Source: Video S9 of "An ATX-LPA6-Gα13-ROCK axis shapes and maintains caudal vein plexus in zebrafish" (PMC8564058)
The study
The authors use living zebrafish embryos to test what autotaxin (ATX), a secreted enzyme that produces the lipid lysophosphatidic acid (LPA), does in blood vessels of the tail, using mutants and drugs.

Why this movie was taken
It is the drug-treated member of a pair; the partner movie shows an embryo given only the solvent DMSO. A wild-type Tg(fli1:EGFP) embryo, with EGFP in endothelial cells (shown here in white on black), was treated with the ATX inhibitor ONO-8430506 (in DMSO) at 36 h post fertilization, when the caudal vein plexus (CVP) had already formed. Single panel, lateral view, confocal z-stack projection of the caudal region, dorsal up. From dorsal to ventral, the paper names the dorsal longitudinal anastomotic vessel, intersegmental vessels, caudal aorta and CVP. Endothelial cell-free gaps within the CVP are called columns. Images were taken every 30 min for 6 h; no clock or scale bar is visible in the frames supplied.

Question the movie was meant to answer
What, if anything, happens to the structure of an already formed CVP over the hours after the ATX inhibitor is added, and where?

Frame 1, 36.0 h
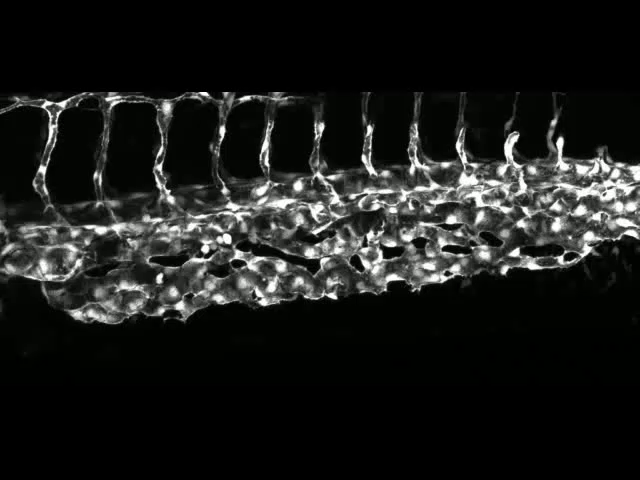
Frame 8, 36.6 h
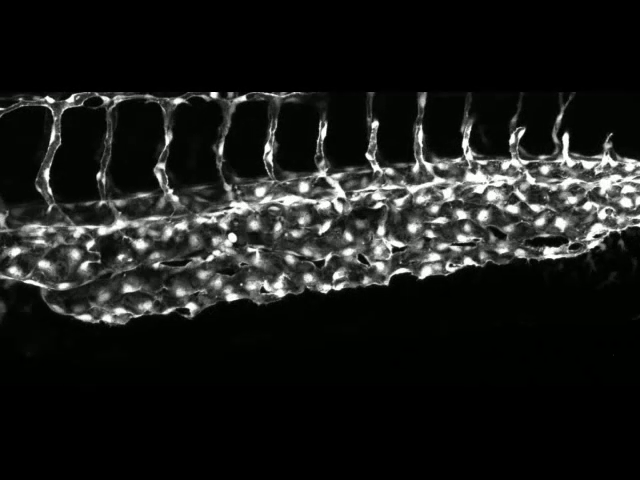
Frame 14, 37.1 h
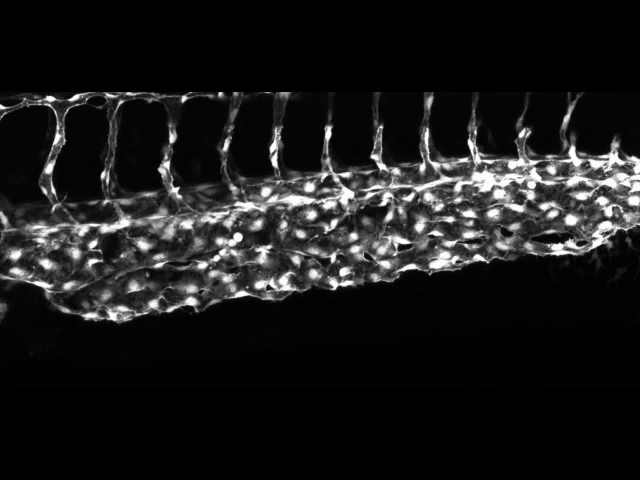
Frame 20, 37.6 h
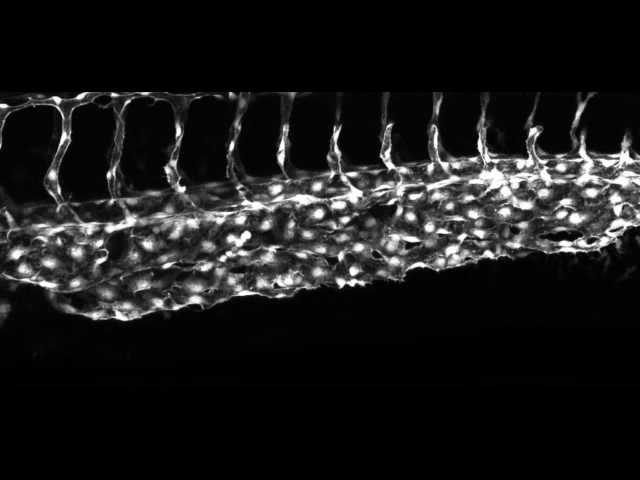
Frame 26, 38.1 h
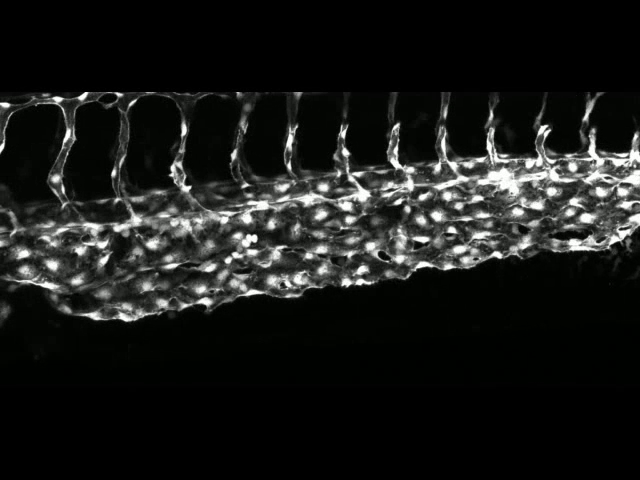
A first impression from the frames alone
The tail-tip column resists the inhibitor and widens again after its minimum. Seen: this column shrinks early with the others but stays open, and is wider from about frame 44 than at its smallest while no anterior-central column returns. Inference: sensitivity to ATX loss may be graded along the tail through vessel age, local LPA or ATX supply, lower pressure near the turn of the circulation, or stiffer surrounding tissue. Lengthening of the tail could also pull this gap open.

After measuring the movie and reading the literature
Two gaps near the tail tip partly reopen
In one fish embryo given a drug against the enzyme autotaxin, most of the followed gaps between tail veins closed, but two near the tail tip shrank and then partly reopened, for a reason that this movie cannot settle.

The main tests of cause could not be run: there is one treated lateral movie, no blood flow at the relevant hours, and no local measure of autotaxin signalling. What follows is seen in one embryo.

After the inhibitor, the gaps ('columns') between tail veins close. The first reader noted that one large column near the tail tip stays open and later widens. It does. The movie contains 13 real images. Against local brightness the column shrinks from 380 px to about 255-265 px at 38-39.5 h, then measures 295-343 px from 40 h. The rebound is about 15 to 50% by threshold, and at some fixed thresholds the final image is back near the minimum.

Of six columns followed, two re-widened. The second lies about 50 px anterior; it fell to 27% of its starting area and returned to 60%. Three columns further forward closed and stayed closed. But the smallest and most posterior column shrank from 61 to 12 px and did not measurably recover, so this is not a simple rule of the tail tip. A mid-plexus gap visible from about 38 to 41 h was not traced back, so the statement that no anterior-central column returns is not secured.

Stretching does not explain the widening: the two columns keep their spacing (52 px at 36 and 42 h), and surrounding tissue changes in area by +5% at most, then shrinks about 10%.

The DMSO partner offers an ordinary account, with gaps. Of six columns followed to 42 h, the three most posterior ended larger and the three others smaller. Wild-type tracking found 39 of 62 such gaps growing by over half, dependent on flow (PMC10706262). I infer that vessel dilation squeezes the columns and that those left open resume normal growth. Against this, only two of the six DMSO columns grew between 38 and 42 h, the rebound window. Weaker dependence on autotaxin at the tail, lower pressure there, or fading drug effect remain open. The paper states that mutants are less affected posteriorly.

Figure 5C shows this embryo but skips the images between 38 and 42 h; Figure 5D boxes columns that vanish, and 5E pools without position. Figure S10 stops at 38 h. The rebound is not described.

What is new is small: two columns partly reopening under inhibitor in one embryo. Measuring column area by somite in several treated and DMSO embryos, with flow recorded and the drug renewed, would decide.

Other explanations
(a) Tail lengthening opens the gap: tested and against it, spacing constant and area factor 0.89-1.05 after 38 h; 0.05. (b) Lower sensitivity of the posterior plexus to ATX loss: fits survival of the two columns and the paper's milder posterior mutant phenotype; does not by itself give a rebound, and the most posterior column shrank to 20% or less; untested; 0.15 as main cause. (c) Partial drug loss or adaptation of tone: predicts rebound elsewhere; the untracked mid-plexus gap at 38-41 h could be such a case; untested; 0.15. (d) Falling pressure at the tail once a fused anterior sac diverts flow: untested; 0.12. (e) Tilt, projection, edge or threshold effect: the tail drifts about 64 px and the 42 h value depends on threshold, but the second column rises at three thresholds over eight images; 0.13.

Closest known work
Nearest: PMC10706262 (opened, passages): wild-type CVP meshes mostly grow from 28-32 to 44-48 hpf, flow-dependent; no ATX inhibition. PMC8564058 (source, opened): same embryo, column loss and anterior-biased fusion; no rebound. PMC6026200 (opened, passages): distal plexus still sprouting while proximal pillars enlarge and fuse; no inhibitor. Search abstract only: PMC5378338 (Yap/Taz and dorsal CVP regression), PMC8318303 (flow and CV pruning), PMC3991570 (another ATX inhibitor). What is left as new: partial re-widening of 2 columns while ATX inhibitor is presumably still present, in 1 embryo.

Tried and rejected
Whole-plexus dark-component totals: dim vessel interiors were counted. Automated tracks of the central slit, x=175 and x=359 slid on to non-columns. The DMSO tip track (x=607) jumped at 40.0 h on to the x=576 column, so its '296' is that column's; my first report wrongly gave 73 -> 296 for the tip column, and this is corrected here. The DMSO x=519 value of 592 at 40.0 h and x=365 value of 111 at 40.5 h are probably a merge and an obstruction or compression fault, and were not used. Intersegmental vessel spacing was unreliable at the tail. The gap near x=418-446 was not tracked back. Cross-sections mmc9 and mmc11 cannot be placed at the tail. Tail flow was not measured in mmc13. The mutant movie was judged by eye, without counts.

